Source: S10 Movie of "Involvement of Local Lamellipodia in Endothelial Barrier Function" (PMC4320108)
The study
The authors film the actin cytoskeleton and cell junctions in living, confluent monolayers of human umbilical vein endothelial cells (HUVEC), and compare cell-edge activity with measurements of barrier function during treatment with various agents. Lamellipodia at cell edges are counted and measured in the time-lapse images.

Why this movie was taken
It tests the role of the small GTPase Rac1, using NSC23766, a drug that blocks Rac1 activation by the exchange factor Tiam1. The cells express GFP-actin (shown in grey; brighter means more GFP-actin). Not every cell expresses it; for another movie in the series the authors state that large areas without signal are occupied by non-expressing cells. Single panel, live fluorescence microscopy at 37°C. NSC23766 (50 µM) is added at 10 min and is not washed out; an on-screen label marks the addition. The printed clock runs from 0 to 40 min over 81 frames, about 0.5 min apart. Scale bar 20 µm.

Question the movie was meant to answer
Does adding NSC23766 change the activity at cell edges or the actin structures in these cells compared with the first 10 min, and if so, how and when?

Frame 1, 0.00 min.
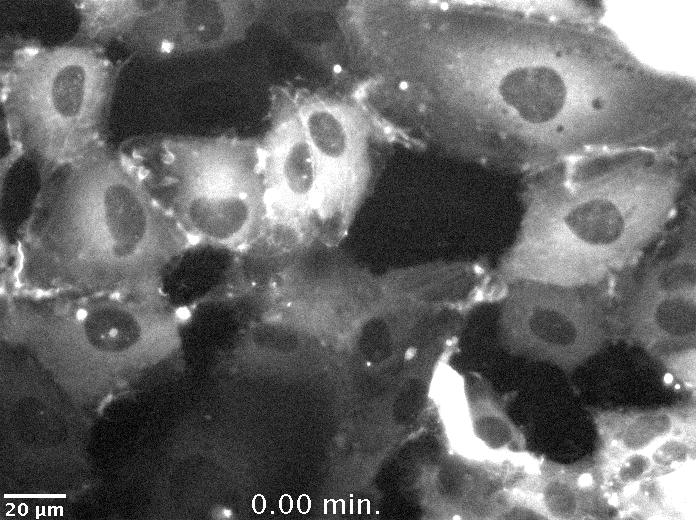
Endothelial cells line vessels as a single sheet, and their barrier depends on how well neighbours hold together through VE-cadherin junctions backed by actin. In such sheets the edges are rarely still: Arp2/3-driven branched actin pushes thin lamellipodia over neighbours, while myosin-bearing bundles pull back. Rac1, switched on by exchange factors such as Tiam1, is a classic driver of that branched actin, so blocking the Tiam1–Rac1 step with NSC23766 will ask how far edge activity here depends on it. Other exchange factors could keep some Rac1 active.

The monolayer is now untreated. GFP-actin reports both the soluble pool, which gives the diffuse glow thickest around the nuclei, and filament-rich structures, which stand out above it. Actin is concentrated at many cell borders, as beaded lines between adjoining cells and as small curled or ruffle-like folds along the outer left edge of the cell with the indented nucleus, which lies left of the bright pair of nuclei. The pair's own lower margin is ragged, and a thin line between its nuclei suggests two abutting cells. The folds are probably lamellipodia or ruffles, but one frame cannot show protrusion. Stress fibres are faint at best. Expression varies greatly, and the dark areas are probably non-expressing cells rather than gaps, so protrusions are easiest to follow where an expressing cell borders one.

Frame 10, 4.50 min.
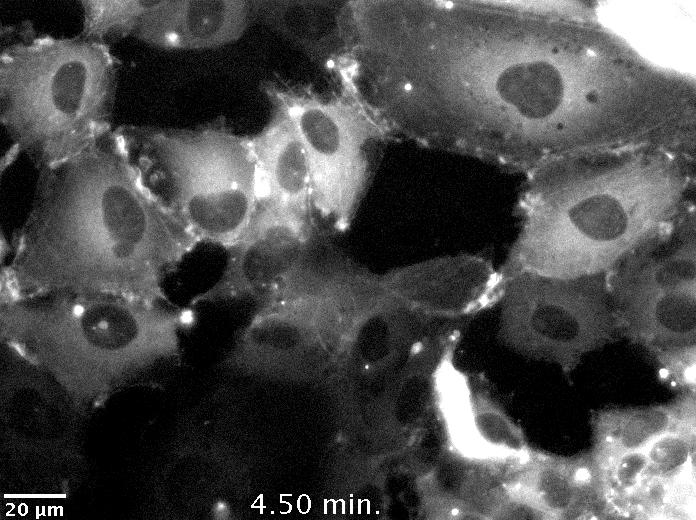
Before any drug, the endothelial edges are already restless, with actin folds forming, moving and disappearing within a minute or so. On the outer left border, between the indented-nucleus cell and its left neighbour, separate curls merge into a wavy, actin-rich ridge by 1–1.5 min; by 4 min this has become a thinner, beaded line, with fresh small curls beside it. The cell at right has lost the fold along its upper margin and gained an actin cluster on its left side. Such fast turnover fits branched-actin lamellipodia and ruffles, probably with Rac1 contributing, while the sheet keeps its overall arrangement. Fine spikes on the bright cells' upper margin may be filopodia or retraction fibres.

The actin line between the two bright nuclei is now clearer, with a step in brightness across it, as expected where two cells abut. Focus drifted at 2 and 3 min and was restored, and this frame is shown with a darker background than its predecessors, so sharper fibres and a newly clear nucleus below are not firm evidence of remodelling.

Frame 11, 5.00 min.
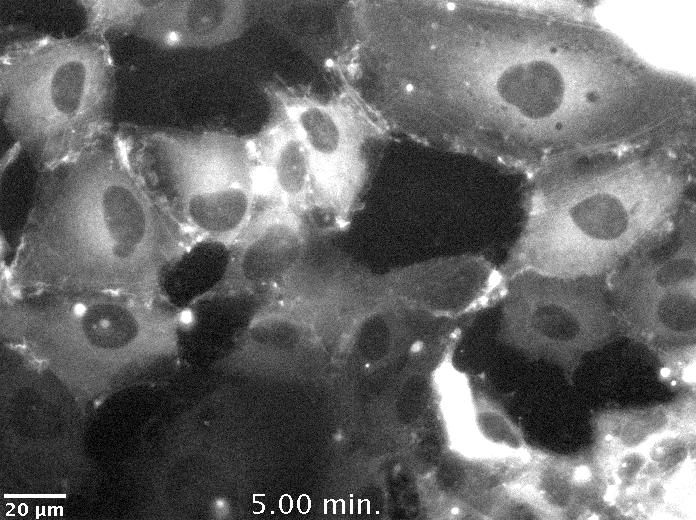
Half a minute on, still untreated, the sheet keeps its arrangement, and little of the change can safely be credited to the cells. The brighter look of the whole field, non-expressing areas included, is only a return to the usual background level after one darker frame, not a rise in GFP-actin. The focus has probably moved slightly toward the basal side: fine parallel actin bundles now stand out where the large upper-right cell meets the bright pair, and faint fibres show in the cell at right. They were probably there already, just out of focus, rather than newly assembled.

The beaded actin line on the outer left border is now strong mainly at its upper end and beside the small non-expressing cell, and the ring-like folds next to it are blurred; the cluster on the right-hand cell's left side is also weaker. Turnover of ruffles within 30 s would fit the pace seen earlier, but raised folds would also fade as focus drops below them. These losses therefore do not show that Rac1-type edge activity is slowing, and they mark how much the baseline can vary without drug.

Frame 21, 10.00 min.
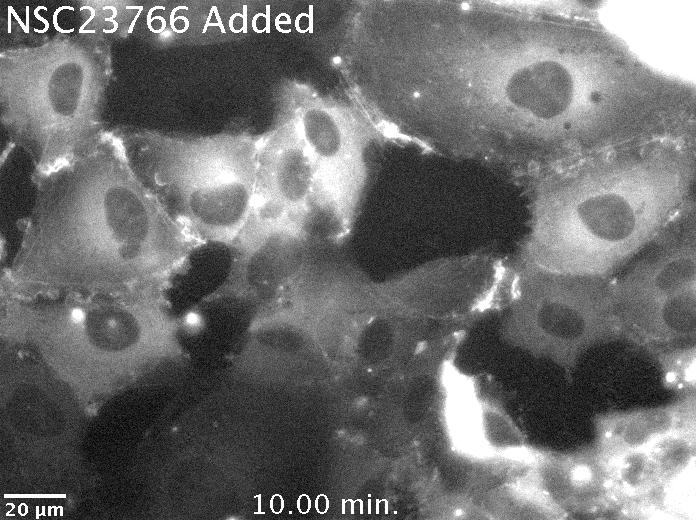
Through the rest of the baseline, the endothelial edges keep forming and dismantling actin-rich folds in local bursts, each at its own time. Where the outer left border meets the small non-expressing cell, GFP-actin builds into a dense cluster by 7 min, thins by 8.5 min and is a lacy ridge at 10 min. Beside it, the expressing neighbour's actin-rich margin turns scalloped and bites into the dark cell's outline, probably a lamellipodium sliding over or under it. An actin mass on the bright pair's upper margin swells from about 6 to 8 min, then fades. The large upper-right cell, only beaded at 8.5 min along its border with the central non-expressing cell, carries a bright ruffle by 10 min.

This is probably bursts of Arp2/3 branching followed by disassembly, and the sheet's layout holds. The outer left border's recovery confirms that its 5 min fading was no lasting decline. NSC23766 is only now added, so these ruffles are the reference, not a drug response; refocusing after 9 min also sharpens them.

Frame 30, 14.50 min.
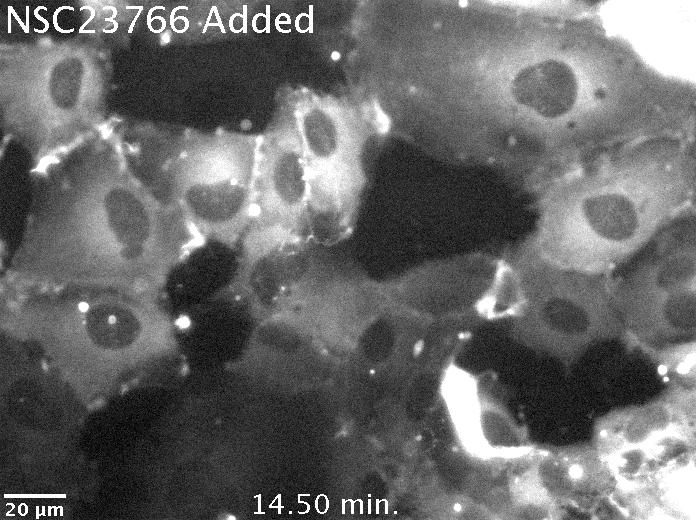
Four and a half minutes into NSC23766, the endothelial cells still build and dismantle actin folds at their edges, so ruffling has clearly not stopped. The large upper-right cell loses its 10 min ruffle by about 11.5 min, but by 14.5 min a new bright fold stands at the same corner beside the bright pair. The outer left border's lacy ridge thins and then rebuilds beside the small non-expressing cell, becoming a dense cluster by 13 min and a bright curl by 14.5 min. The indented-nucleus cell's left neighbour also gains a dense actin band where it meets the cell above it. Below and left of the right-hand cell, the baseline folds persist and now outline a triangle. Loss followed by renewal resembles the untreated bursts. The drug may not yet have lowered active Rac1 enough, or other exchange factors may be sustaining actin assembly.

The beaded junction lines around the bright pair sharpen only in the last half minute, as blurred focus is restored, so they are not evidence of junction strengthening. The smoother margin against the small dark cell might be lamellipodial withdrawal, but the thin basal lamella could simply have left focus.

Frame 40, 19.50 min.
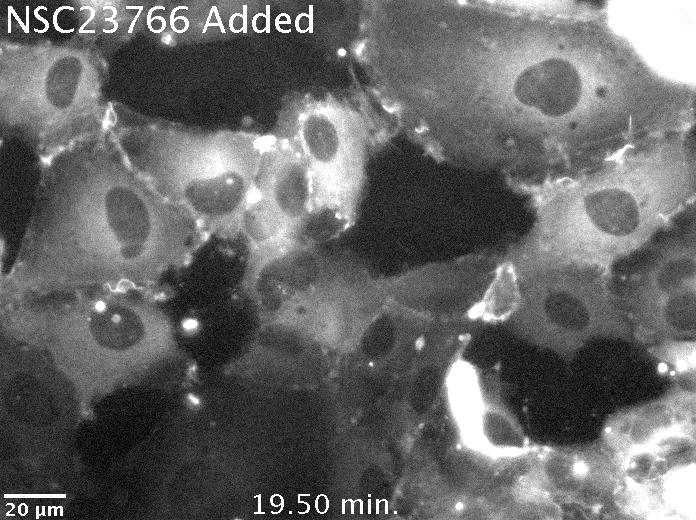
Nine and a half minutes into NSC23766, the endothelial edges are still assembling actin, so the drug has not abolished ruffling, though several broad ridges have given way to thin lines. At the border between the indented-nucleus cell and the bright pair, junctional actin thickens until about 16 min, then is lost from below, leaving a dense knot at its upper end by 18 min. Beside the small non-expressing cell, the folds keep changing shape until 18.5 min, then shrink to beads. Meanwhile a fresh wavy fold appears on the border above the lower-left cell, and a spiky cluster with a filopodium-like projection forms between the large upper-right and right-hand cells. The right-hand triangle enlarges slightly, to about 300 µm², with a strong actin rim; it is probably an overlap of two expressing cells' lamellae, since its interior is brighter than either.

The expressing strip separating the two small dark cells disappears by about 17 min, and their outline becomes ragged, so neighbours have probably withdrawn overlapping lamellae, or the dark cells have spread. Partial Rac1 inhibition could favour withdrawal, but local loss with renewal elsewhere also matches baseline, and focus swings complicate counting protrusions.

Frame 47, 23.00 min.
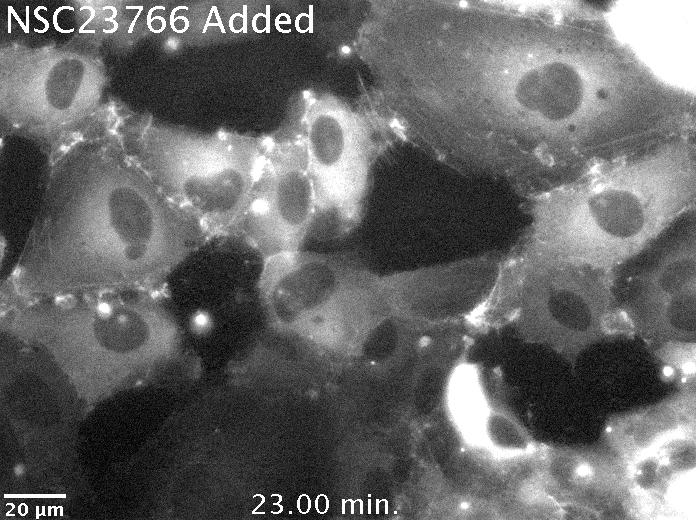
Thirteen minutes into NSC23766, the endothelial sheet still assembles actin at its borders, with loss at some edges and strong gain at others. The wavy fold above the lower-left cell flattens into a line by 20 min and ends as a row of puncta. In contrast, the border between the right-hand and large upper-right cells builds a dense, broad actin cluster by 22–22.5 min, only partly dispersed at 23 min, and a small ring-like fold appears near the dark cells below. The right-hand triangle keeps its outline; folds at its base break up and re-form, and by 23 min actin is densest there, with fine streaks. Weaker branched-actin protrusion under reduced Rac1 activity could explain the beading, but the new cluster shows that broad assembly is not blocked.

Actin between the indented-nucleus cell and the pair rebuilds from about 20.5 to 22.5 min, so its earlier loss was transient, and the line between the two bright cells thickens before becoming beaded again. The small dark cells' outline smooths and advances toward the bright pair, probably as neighbouring lamellae withdraw or the dark cells spread. The fibres visible at 23 min partly reflect lower focus, so new stress-fibre assembly is not established.

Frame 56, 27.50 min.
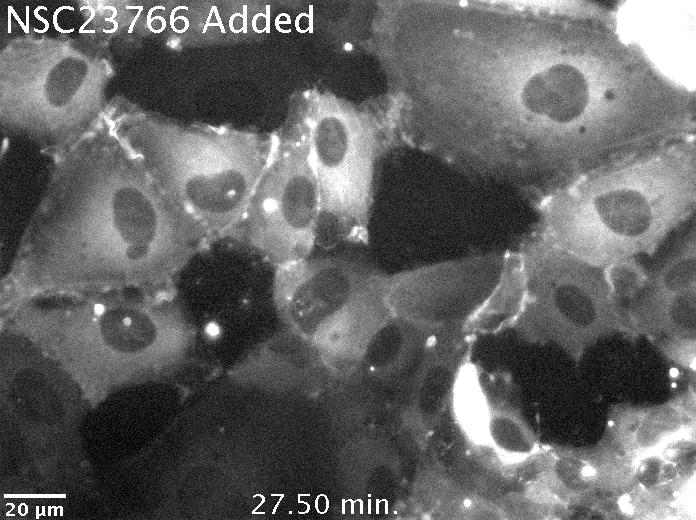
Seventeen minutes into NSC23766, the endothelial cells can still drive large actin rearrangements, so the drug has not shut down protrusion. Below the right-hand cell, at its border with a dim neighbour, a small actin ring appears at 25 min and widens from about 7 µm to 13 µm by 27.5 min, when its actin is strongest as an arc on one side. This is probably a travelling wave of branched actin, like a circular ruffle. The lower end of the brighter cell in the pair spreads as a thin, ruffle-edged sheet around 25 min; by 27–27.5 min much of that sheet is gone and actin is bunched at its outer corner, probably a lamellipodium folding back. Residual Rac1 activity, or another route to Arp2/3, could support both.

Between the indented-nucleus cell and the pair, coarse clusters become a narrower, more continuous line by 25 min, still present at 27.5 min. Branched-actin folds may be giving way to linear junctional actin there, but a barrier gain cannot be inferred. The right-hand triangle stays open with a slightly thinner actin rim, and branched folds return at the upper-left junction. Fine fibres fade as focus rises, so their disappearance does not establish disassembly.

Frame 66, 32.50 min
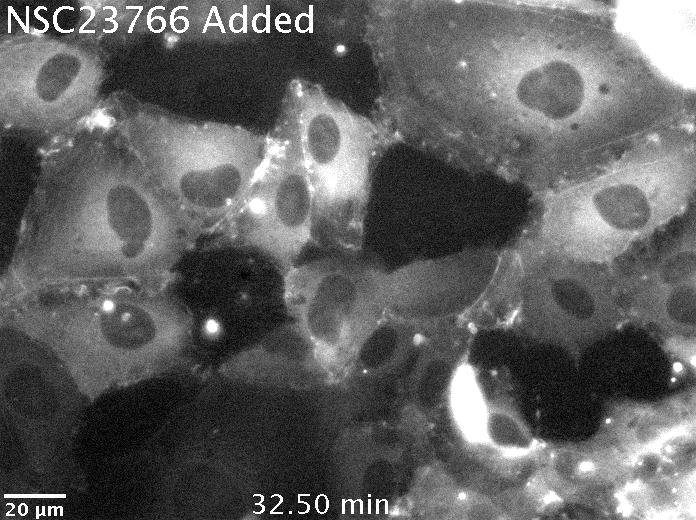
Twenty-two minutes into NSC23766, the endothelial edges still cycle between protrusion and withdrawal, so Tiam1–Rac1 inhibition has not locked them into a quiet state. The actin ring below the right-hand cell opens into a ruffle on that cell's lower margin at 28.5–29 min, and broad folds spread along the same cell's upper border from 28 to 29.5 min; both have faded by 32 min. The brighter cell of the pair re-extends its lower end as a thin lamella from about 28.5 min, still spread at 32.5 min. Between the indented-nucleus cell and the pair, actin clusters wax and wane, and a dense cluster caps the upper end by 32.5 min; the shift toward linear junctional actin I suggested earlier did not last.

The right-hand triangle keeps its area, but its rim loses actin, leaving a thin arc on one side and a spiky clump at its base; overlap can probably outlast active branching at the edge. The cell below the pair draws its left margin and nucleus away from the small dark cell, whose outline gains a pointed corner; retraction or the dark cell's spreading could explain this.

Residual Rac1 activity probably sustains the protrusions. Fine straight fibres near the right-hand cell may reflect lower focus, so stress-fibre gain remains unproven.

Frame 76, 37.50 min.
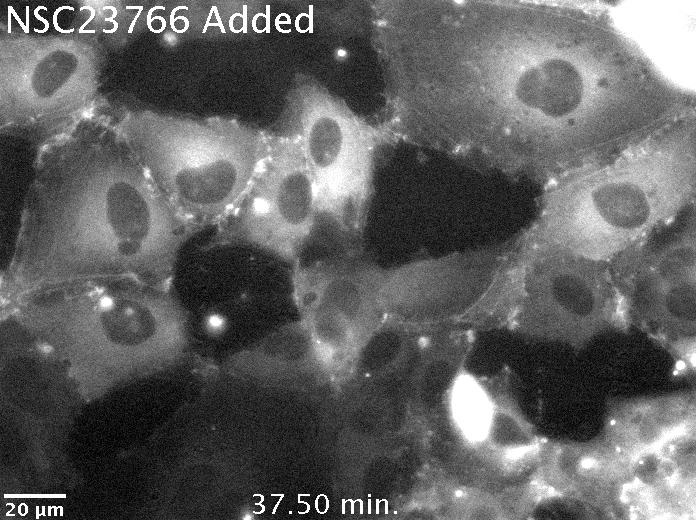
Twenty-seven minutes into NSC23766, the endothelial cells still make actin folds, but several broad assemblies break down into beads late in this interval. The dense cluster between the indented-nucleus cell and the pair lasts until about 35 min, fragments by 36 min and is a row of puncta at 37.5 min; actin on the line between the two bright cells also peaks around 35–36 min and fades. The right-hand triangle stays open until about 35.5 min; its actin rim then fades into a dim, speckled patch by 37.5 min. This could reflect declining branched-actin protrusion under reduced Rac1 activity, yet similar losses here have reversed before.

Assembly continues elsewhere: the upper-left junction sprouts finger-like folds at 33.5–34 min, a curved ruffle from the large upper-right cell's corner beside the pair projects over the central non-expressing cell at 35.5–36 min, and a new cluster appears below the right-hand cell from 36.5 min.

At lower right, the very bright, elongated cell begins to shorten, from about 25 to 22 µm between 36 and 37.5 min, as its lower arm fades. Focus rises at the end, so the newly beaded borders and the fading lower lamella of the brighter cell do not establish junction strengthening or withdrawal. The small dark cell's ragged upward advance, visible from 35 min, is more convincing.

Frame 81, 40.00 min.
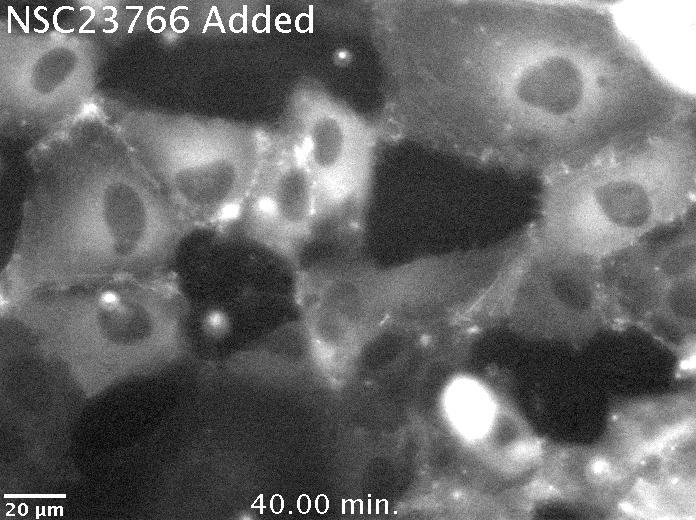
Thirty minutes into NSC23766, the clearest new event is in the very bright, elongated cell at lower right: between 37.5 and 38 min the thin tether joining its upper end to the neighbouring border disappears, and the cell shortens and widens to an oval about 19 µm long. Loss of an adhesion followed by contraction is probable; poorer focus exaggerates its roundness.

Elsewhere, the endothelial edges still gather and lose actin, now mostly as short beads and compact knots. The cluster below the right-hand cell thins by 38 min, broadens again by 39 min, then falls to beads. Along one side of the faded triangle, actin strengthens into a gently curved, streaky edge by 39–39.5 min, perhaps a tensed bundle. Between the indented-nucleus cell and the pair, actin collects in a knot at the lower end, and the line between the two bright cells regains a dense cluster, so its fading at 37.5 min was temporary. Blur in the last frame makes final losses doubtful.

Across the movie, the drug causes no abrupt stop, edge collapse or clear stress-fibre gain. Broad folds occupy nearly as much area after treatment as before, about a tenth less in the last 10 min when focus is also poorer. Residual Rac1 or other routes to Arp2/3 may sustain them. A small drop in lamellipodial frequency could be missed, and barrier function cannot be read here.

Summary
In this endothelial sheet, actin at the cell borders is continually assembled and dismantled. Branched actin probably drives thin lamellipodia and ruffles over neighbours, while junctional actin and contraction hold or withdraw the edges. From 0 to 10 min, untreated cells built and lost curled folds within minutes, each border on its own schedule. After NSC23766 at 10 min, this turnover continued. By 19.5 min, some broad ridges had become thin lines or knots, yet a wavy fold and a spiky cluster had newly formed. Large events followed: an actin ring below the right-hand cell widened from about 7 to 13 µm between 25 and 27.5 min and opened into a ruffle, and broad folds spread along that cell's upper border at 28–29.5 min. The brighter cell of the central pair extended a lamella around 25 min, partly withdrew it by 27.5 min and extended it again from 28.5 min. A triangular overlap near the right-hand cell stayed open at about 300 µm² from 18.5 to 35.5 min while its actin rim faded. The expressing strip between two small non-expressing cells disappeared by 17 min. A very bright cell lost its tether and became compact at 38 min. The sheet stayed recognisable throughout.

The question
The movie shows no large drug effect. NSC23766 causes no abrupt stop in edge activity, no general edge collapse and no clear gain in stress fibres. In well-focused frames, the area of broad actin folds after the drug stays close to the first 10 min: slightly lower at 10–20 min, slightly higher at 20–30 min and about a tenth lower at 30–40 min, when focus is also poorer. An untreated sheet in the same series varies at least as much in its total fold area. The share of folds that is new within a minute is also similar before and after. Individual borders do quieten, such as the triangle's rim after 20 min and the right-hand cell's upper border after 31 min, but others become active. This would fit partial Rac1 inhibition, with residual Rac1 or other pathways sustaining the rest, or no effect on these edges. A modest fall in lamellipodial frequency or reach cannot be excluded: the baseline is short, few of its frames are well focused, and this field has no vehicle control. Counting protrusions at many edges would decide.

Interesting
First, the small non-expressing area grows from about 500 to 900 µm² between 10 and 40 min, as the strip crossing it vanishes and neighbours shift around it. Over the same time the central non-expressing area shrinks by roughly a tenth, so the drug did not make expressing edges withdraw everywhere. Neighbours may be withdrawing overlapping lamellae around the small area, or the dark cells may be spreading. I am confident of the boundary changes, not their cause; a membrane dye and labelled VE-cadherin would distinguish these and exclude a gap.

Second, the very bright, elongated cell at lower right loses its lower arm gradually and its upper tether between 37.5 and 38 min, shortening from about 25 to 19 µm in two minutes. Retraction, detachment or early death are possible; defocus exaggerates the roundness. Z-stacks with a caspase reporter and vehicle control would help.

Third, the triangle's interior is brighter than either neighbour, as if two expressing lamellae overlap there, and the overlap persists after its rim loses actin. In other endothelial sheets, intermittent Arp2/3-driven lamellipodia at junctions let new VE-cadherin adhesions form (PMC5738342), so this overlap may be maturing into contact; this is speculative. Imaging a Rac1 activity sensor with VE-cadherin would test it.

